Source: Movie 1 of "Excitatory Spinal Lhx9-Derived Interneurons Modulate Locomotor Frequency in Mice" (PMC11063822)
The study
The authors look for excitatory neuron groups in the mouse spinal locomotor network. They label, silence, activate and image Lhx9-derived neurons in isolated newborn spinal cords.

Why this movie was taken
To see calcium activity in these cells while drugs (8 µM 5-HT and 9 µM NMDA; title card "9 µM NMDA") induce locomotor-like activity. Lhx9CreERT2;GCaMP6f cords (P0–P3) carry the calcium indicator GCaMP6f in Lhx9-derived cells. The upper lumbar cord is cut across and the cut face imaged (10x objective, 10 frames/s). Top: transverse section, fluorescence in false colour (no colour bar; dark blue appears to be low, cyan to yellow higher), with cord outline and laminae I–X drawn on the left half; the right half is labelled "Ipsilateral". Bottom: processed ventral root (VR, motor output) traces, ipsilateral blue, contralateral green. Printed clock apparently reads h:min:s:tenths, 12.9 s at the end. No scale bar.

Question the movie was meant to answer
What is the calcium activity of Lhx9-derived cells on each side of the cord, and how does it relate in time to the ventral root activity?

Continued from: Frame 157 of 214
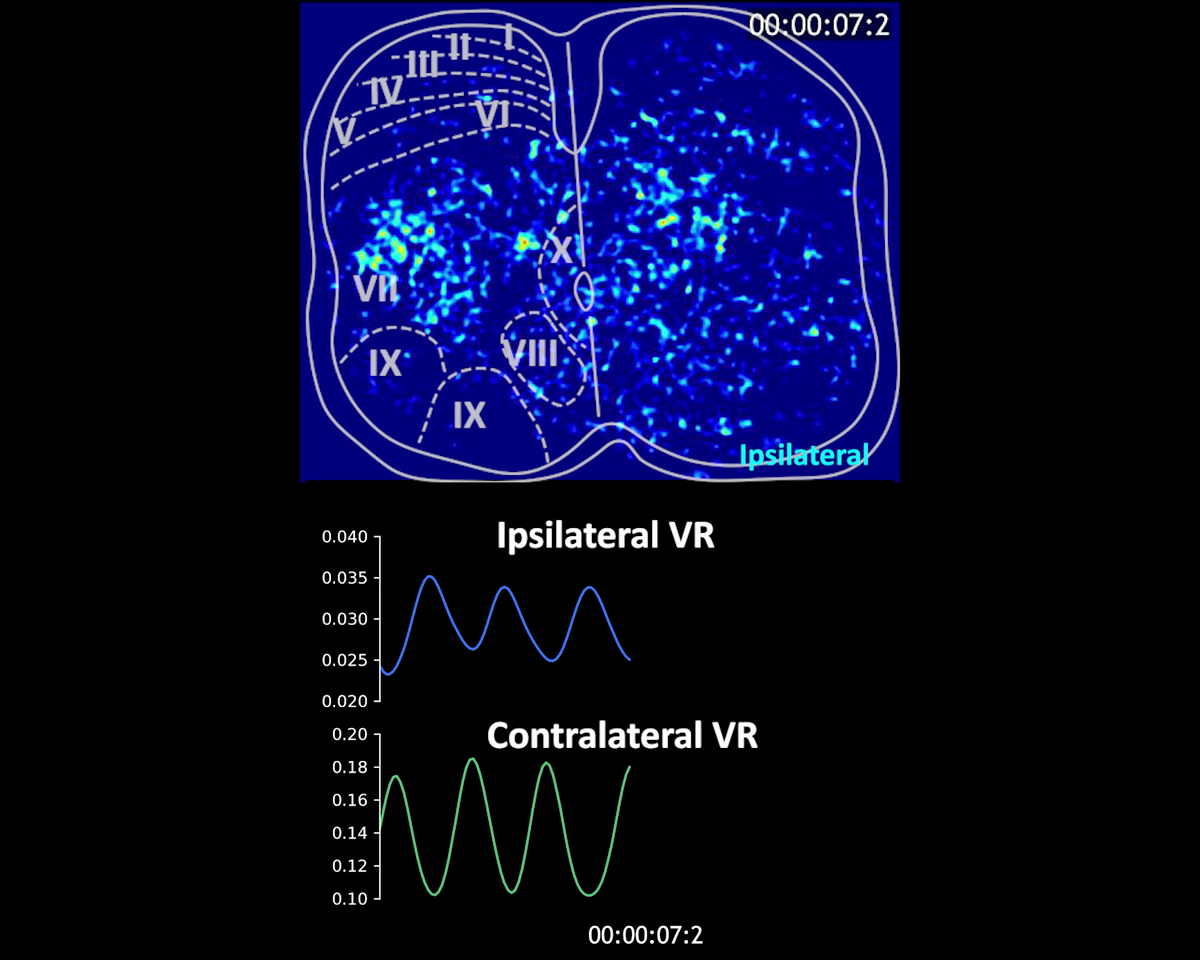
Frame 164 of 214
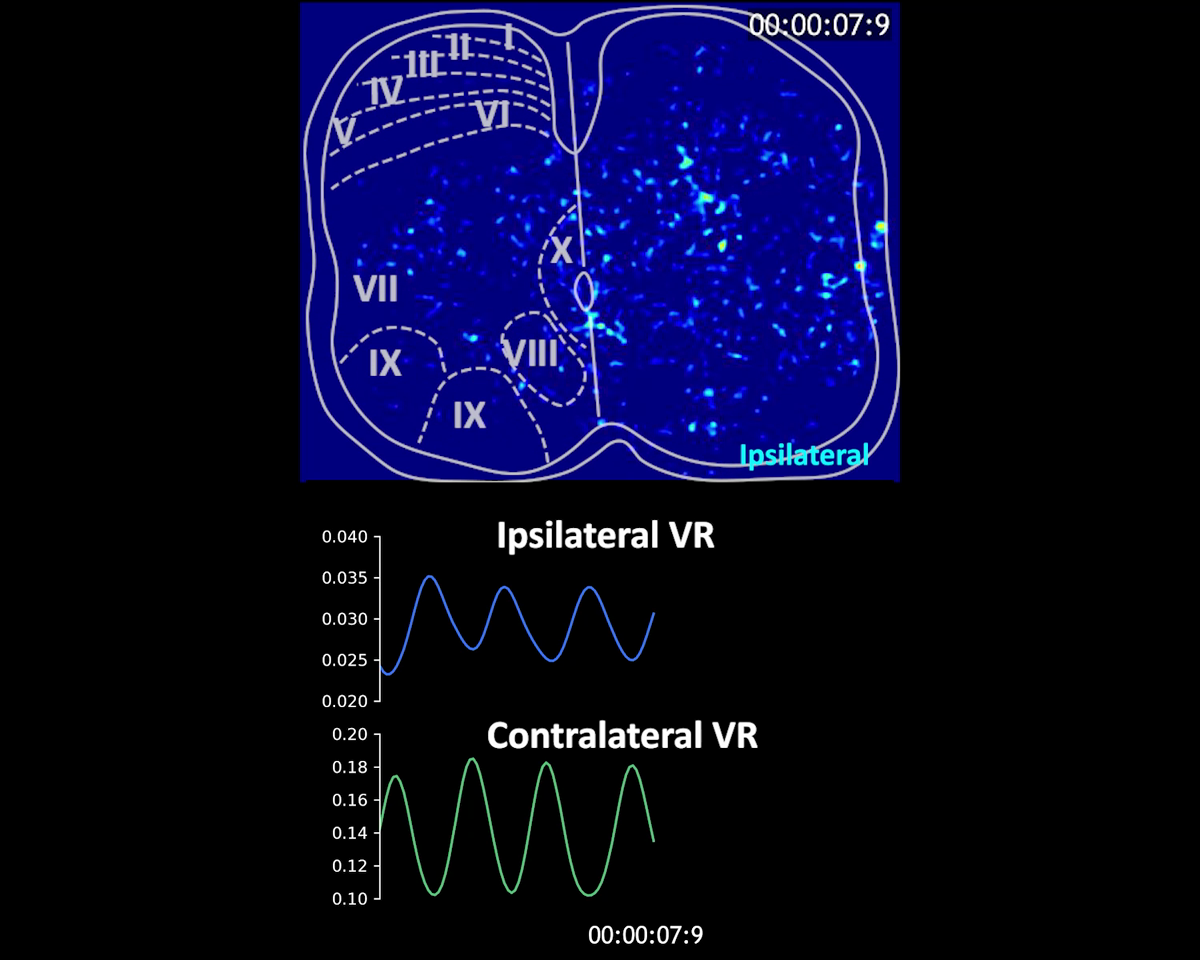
The contralateral Lhx9-derived neurons reach their fourth peak together with their motor output and then shut down, again in phase. GCaMP6f in lateral and upper lamina VII is dense from 7.2 to 7.4 s, around the root's peak near 7.3 s, about 2.5 s after its last. The lateral group is still strong at 7.6 s, then thins and is almost silent by 7.9 s, with the root about halfway down; indicator decay probably prolongs this tail.

Midway through the handover, at 7.6–7.7 s, signal strengthens along the midline ventral to the central canal, where the ventral commissure lies. Crossing axons could contribute, though this brief rise cannot show direction or effect.

The ipsilateral root has climbed to about 0.031, yet calcium there is still patchy, with foci centrally and at the lateral margin, so strong recruitment lags motor onset this time. The medial-to-central patch I called possibly tonic thins by 7.6 s, which favours delayed shut-off instead.

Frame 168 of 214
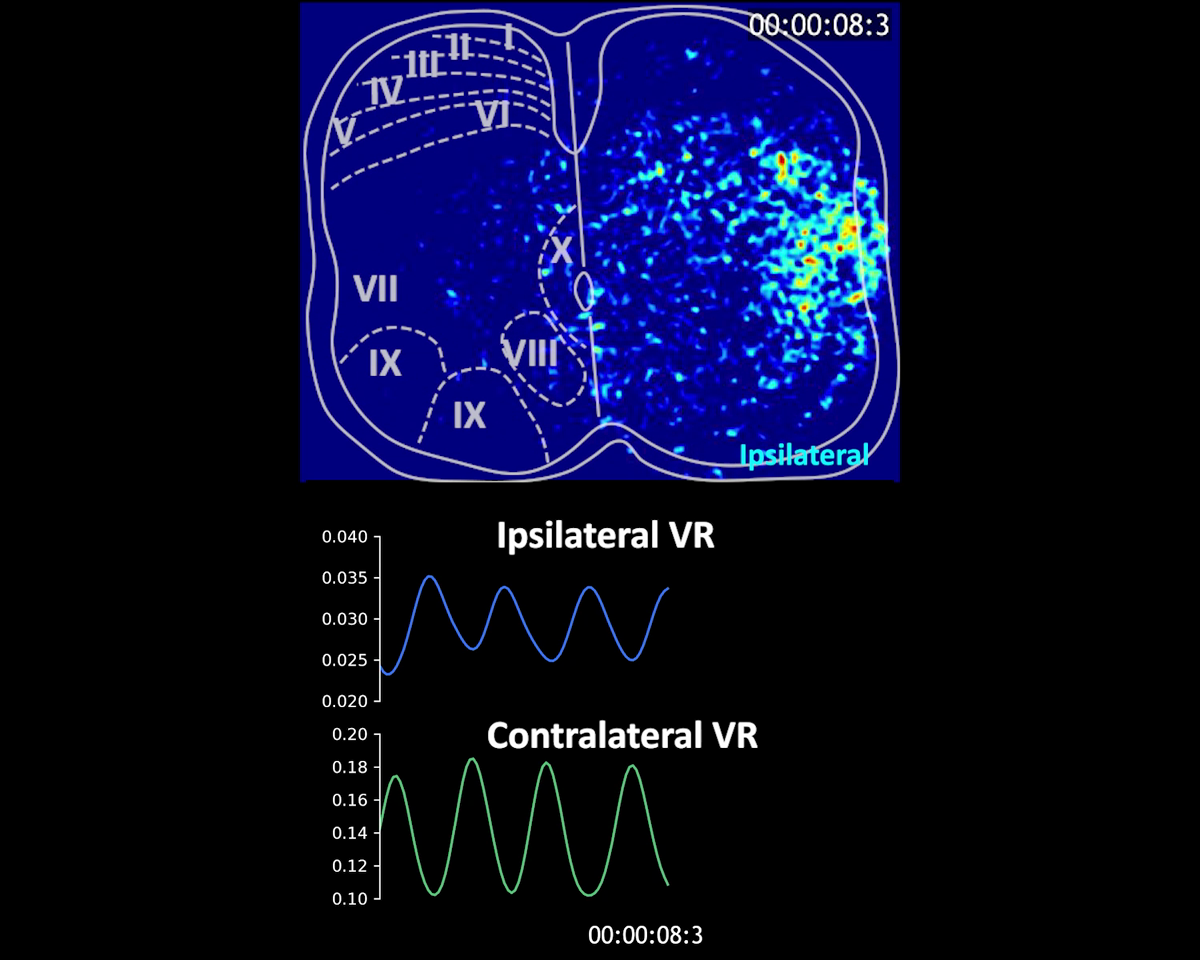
The ipsilateral network drives its Lhx9-derived neurons into a fourth burst, and recruitment moves from scattered central and marginal activity to a concentrated lateral surge. At 8.0 s GCaMP6f signal first broadens in the central upper intermediate grey, with foci along the lateral margin. The lateral group then thickens at 8.1 s and spreads inward, becoming dense and very strong by 8.3 s. So steep a rise within about 0.2 s suggests that many cells join nearly together, perhaps through mutual excitation or a shared input.

The ipsilateral root has already climbed most of the way, to about 0.034, and is slowing when the surge arrives. These lateral cells therefore more likely reinforce this motor burst than start it, as on the contralateral side, subject to indicator delay and trace smoothing. Central cells show the first activity, but the difference is small against the speed of the surge, so it does not establish that they drive the lateral group.

Contralateral lateral VII is nearly silent as its root falls toward 0.108, consistent with crossed inhibition, while weak signal remains near lamina X.

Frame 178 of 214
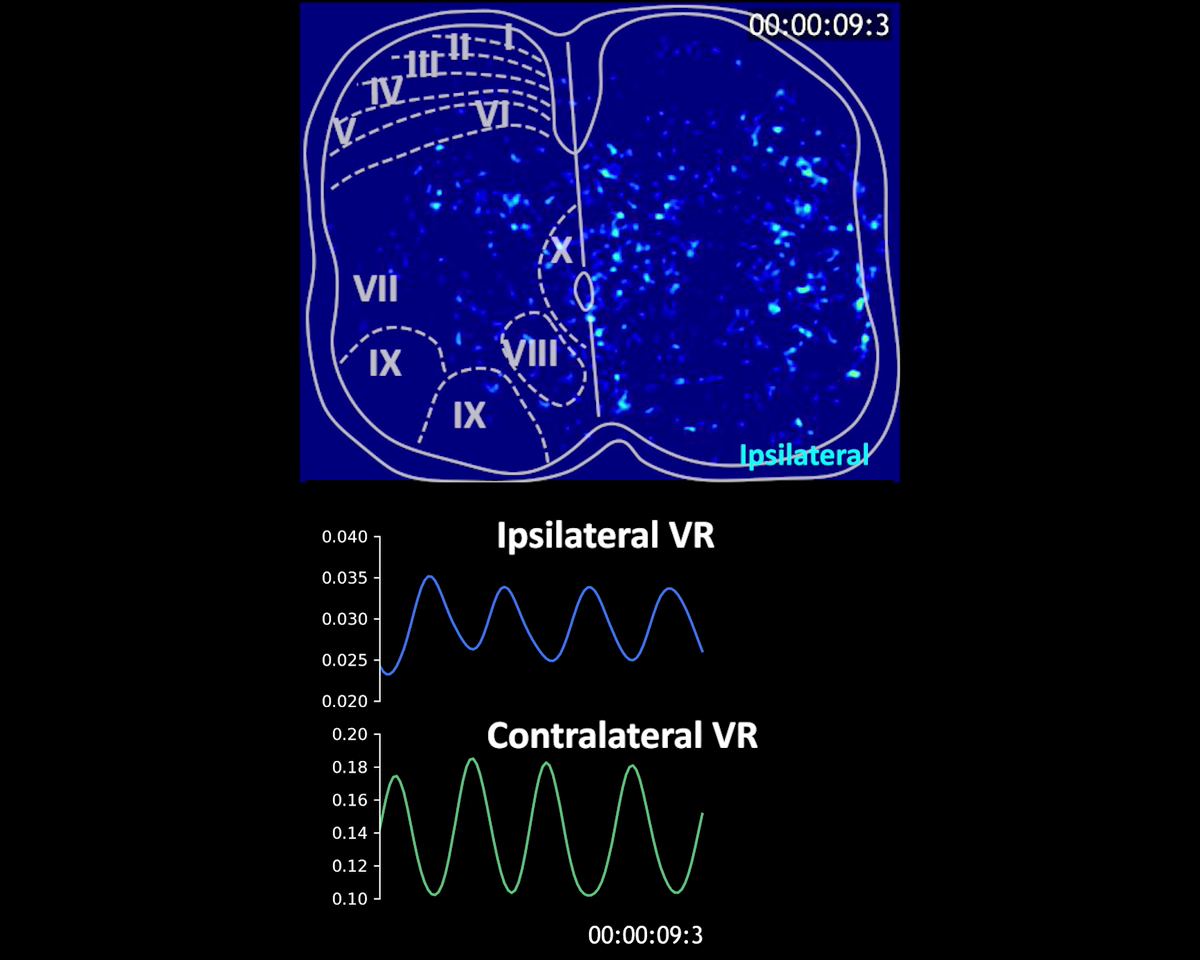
The ipsilateral Lhx9-derived neurons reach the peak of their fourth burst just after their motor output, then shut down. GCaMP6f signal spreads inward through the upper lateral intermediate grey and is strongest at 8.6 s, while the root peaks near 8.3 s. It remains concentrated laterally at 8.8 s, thins by 9.0–9.1 s and is sparse by 9.3 s, with central and medial signal fading in proportion; indicator decay probably prolongs this fall.

Across four ipsilateral bursts, calcium has moved from leading the root by about 0.4 s to lagging it by about 0.3 s, and the contralateral side has moved the same way. The two sides' calcium has stayed in alternation, and so have the two roots; only calcium against roots has slipped. Changed recruitment on both sides at once could do this, but a small mismatch between the time bases of the images and traces is more likely. My inference that lateral cells reinforce rather than start the burst is therefore not secure.

The contralateral root turns up near 8.6 s and reaches about 0.15, yet only scattered foci return to upper and medial lamina VII by 9.3 s. Lateral VII remains largely quiet, repeating the late recruitment there, probably as crossed inhibition lifts.

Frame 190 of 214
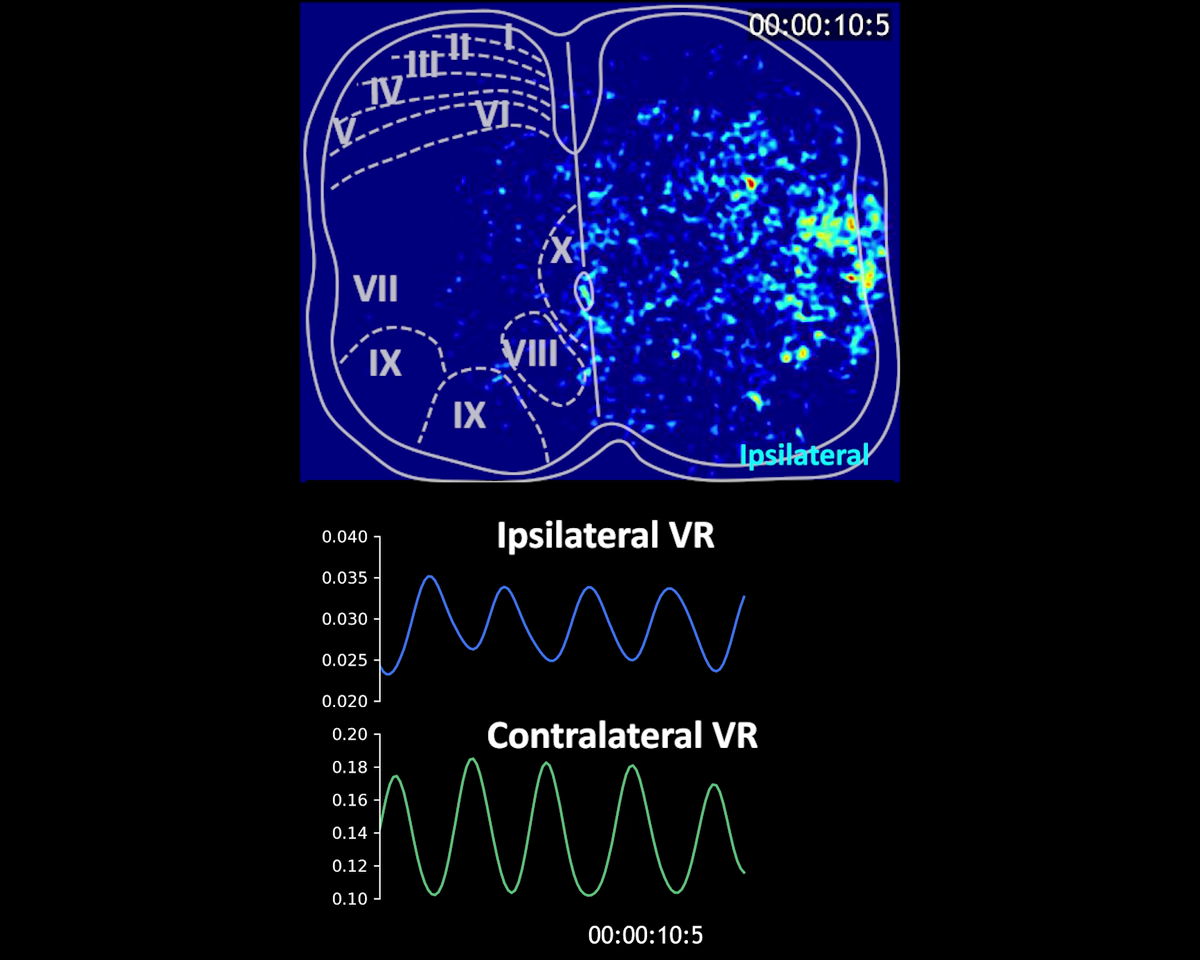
The network completes a fifth contralateral burst, its weakest so far, and hands over to a fifth ipsilateral one. Contralateral Lhx9-derived neurons gather into a lateral lamina VII cluster from 9.5 s. GCaMP6f is densest there at 9.8 s, about 0.2 s after the root peaks near 9.6 s, and is nearly gone by 10.3 s. Lateral calcium reaches only about half its level in the previous two bursts and the root peak is also lower, about 0.17, so this cycle probably recruited fewer labelled cells and fewer motor neurons, or synchronised them less well.

Ipsilateral neurons are quietest at 9.5–9.7 s, around their root's trough. An upper central group revives by 9.9 s, while the contralateral lateral cluster is still strong, so crossed inhibition, if it is holding this side down, does not silence all cells equally. Activity broadens and reaches lateral foci at 10.1–10.3 s, then surges laterally by 10.5 s, with the root already near 0.033. Early central activity before the lateral surge repeats the fourth burst, though any connection between the two groups is untested.

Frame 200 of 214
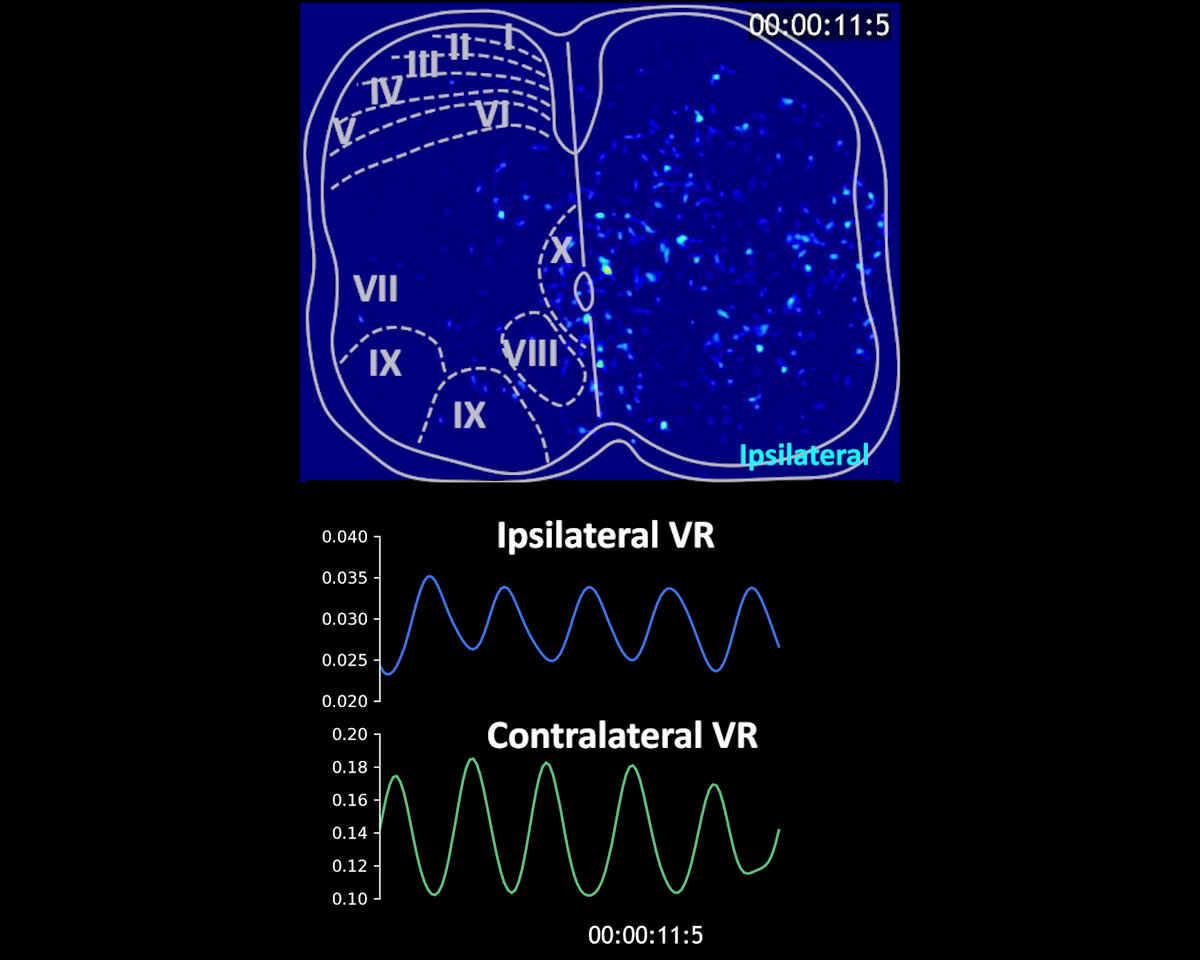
The ipsilateral Lhx9-derived neurons complete their fifth burst near in phase with their motor output, then shut down from medial to lateral. GCaMP6f signal is very strong from 10.7 to 11.0 s while the root peaks at 10.7 s, so calcium is centred slightly after the root, a smaller lag than in the fourth burst. Central and medial cells thin first, while the lateral focus stays intense to 11.0 s, shrinks by 11.3 s and is gone by 11.5 s. Lateral cells probably receive stronger or longer excitation, with indicator decay adding to the tail.

The contralateral root behaves differently this time: it bottoms near 0.115 instead of 0.103, lingers, then climbs to about 0.14 after 11.2 s. Crossed inhibition during the ipsilateral burst could have delayed that rise. Lateral lamina VII remains almost silent, with only a few upper medial foci. Other neurons, or labelled cells outside this plane, may begin this motor burst; but calcium has trailed the traces by some tenths of a second in the last cycles, and that offset alone could hide the cells' onset. By 11.5 s both sides show little calcium, unlike the earlier overlapping handovers.

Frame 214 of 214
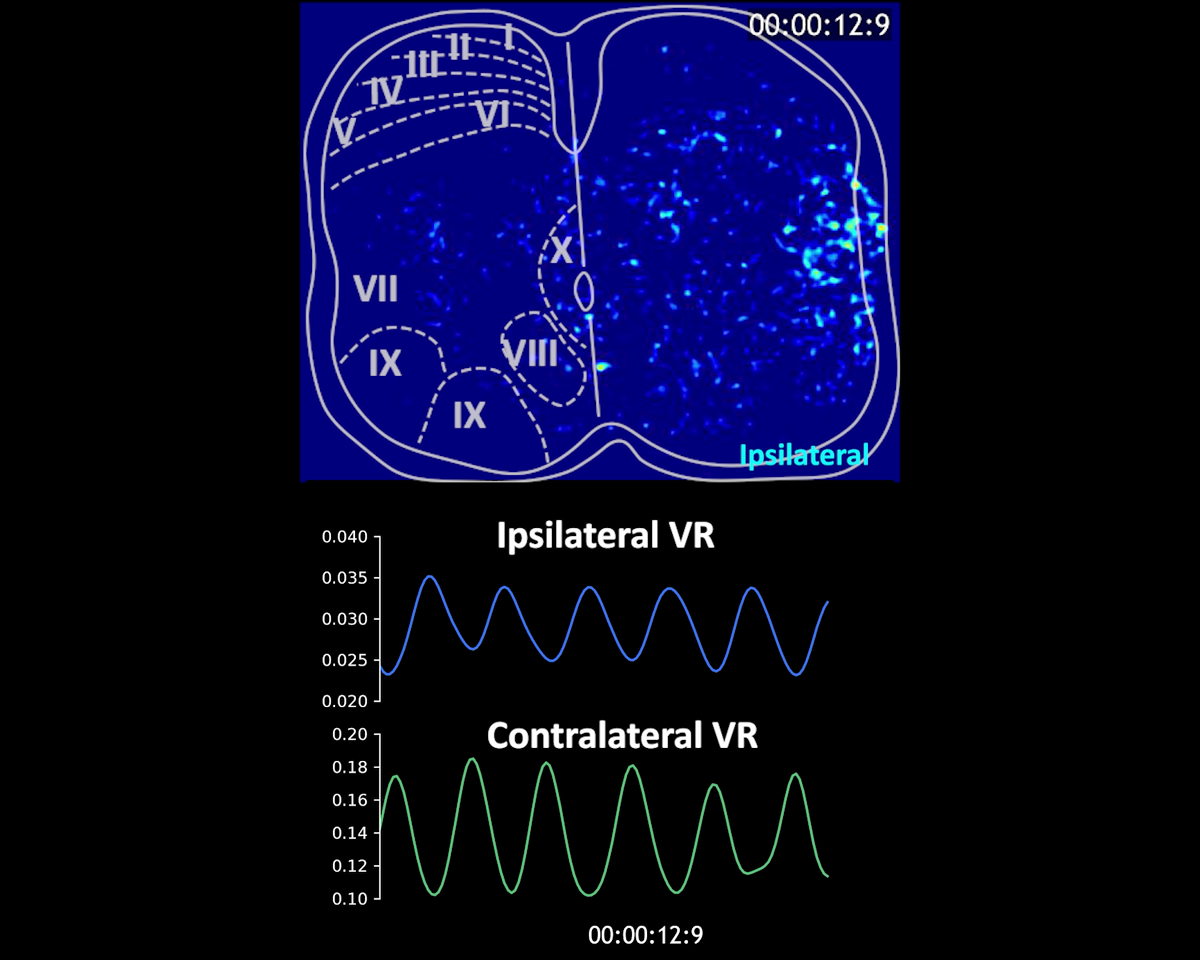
The network completes a sixth contralateral burst, then begins a sixth ipsilateral one. The contralateral Lhx9-derived neurons were late rather than left out: a few lateral lamina VII foci appear at 11.7 s, a cluster forms by 12.0 s as the root peaks, and GCaMP6f is densest at 12.2–12.4 s before nearly vanishing by 12.9 s. This is the brightest lateral VII burst since time zero, nearly three times the previous one, although the root's peak, about 0.176, is ordinary. The cells peak about 0.4 s after their root, which could mean that they follow or reinforce motor output. Because the ipsilateral side has also slipped later against its root, a timing mismatch between images and traces is at least as likely. The lateral start also shows that medial-to-lateral recruitment is not a fixed order.

Ipsilateral cells are mostly silent at 12.0–12.2 s, around their root's trough, consistent with crossed inhibition. Activity broadens by 12.7 s and concentrates laterally by 12.9 s as the root climbs to about 0.032.

Across these cycles, the lateral populations alternate, each broadly in phase with its own root. This supports participation in the locomotor network; whether they generate the rhythm needs silencing or activation.

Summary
Under steady NMDA and 5-HT, the lumbar network generates a left–right alternating rhythm. Because the drive is constant, the rhythm must come from the network and its cells. Ventral roots burst about every 2.1–2.5 s: contralateral peaks fall near 0.4, 2.7, 4.8, 7.3, 9.6 and 11.9 s, ipsilateral peaks near 1.4, 3.6, 6.0, 8.3 and 10.7 s. Lhx9-derived cells take turns with them. Contralateral GCaMP6f, mainly in upper and lateral lamina VII, is high at 0 s and around 2.4, 4.8, 7.4, 9.8 and 12.3 s. Ipsilateral signal, strongest in the matching upper lateral intermediate grey with only a fringe in the deep dorsal horn, peaks around 1.1, 3.5, 6.1, 8.6 and 10.8 s, and a sixth burst is starting at 12.9 s. Each lateral population fades as the other side takes over, probably through crossed inhibition, though handovers often overlap. Medial and central cells are less completely silenced. Recruitment probably also depends on local excitation, which this movie does not test.

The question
Partly. Lhx9-derived cells are rhythmically active on both sides, and their lateral populations alternate, each broadly in phase with its own root: contralateral at frames 108, 133 and 158, ipsilateral at frames 120, 145 and 192. Lateral calcium correlates with its own root (about 0.8 ipsilateral, 0.6 contralateral) and against the opposite one (about −0.7 and −0.6). The exact timing is not settled. Calcium peaks range from about 0.4 s before the root to 0.4 s after it, in a steady drift that probably reflects the time bases of images and traces; indicator kinetics and smoothed traces blur it further. No lead or lag should be read from single bursts. One cord is shown, without resolved single cells or a no-drug comparison. The activity supports participation in the locomotor network, but cannot show whether these cells generate, transmit or follow the rhythm.

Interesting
1. Medial and central cells often stay active, or revive early, while lateral cells are silent (ipsilateral, 4.6–5.1 s; contralateral, 6.4–7.0 s). Contralateral signal near lamina X and in VIII follows neither root clearly. Lhx9-derived neurons may include subgroups with different inputs; in chick embryos the dI1 class that expresses Lhx9 projects either ipsilaterally or across the midline (PMC2704203). Low to moderate confidence: light from both sides overlaps near the midline, and central and lateral cells rise almost together once a burst surges. Test by single-cell imaging with phase analysis and retrograde labelling of commissural and ipsilateral projections.

2. Calcium slips from leading to lagging its root by about 6% of elapsed time, equally on both sides (calcium cycles average about 2.5 s, root cycles 2.3 s), while left and right calcium, and left and right roots, each stay in alternation. Coupled cells and roots should share one period, so a playback or sampling mismatch is more likely than changing recruitment. Moderate to high confidence. Test with raw root recordings, shared triggers and longer imaging.

3. Calcium size is not tied simply to motor output. Ipsilateral lateral bursts weaken by nearly half while root peaks barely change. The weakest contralateral burst accompanies the smallest root peak (9.6–9.8 s), yet the next, after the root lingers near its trough, is the brightest since the start with an ordinary root peak. Diffuse and midline signal falls severalfold meanwhile, so the indicator's background may be fading while lateral recruitment persists. The root's rise before lateral VII at 11.2–11.7 s fits the timing offset above and need not mean that other cells start it. Low confidence. Test with unprocessed fluorescence from single cells over many cycles.

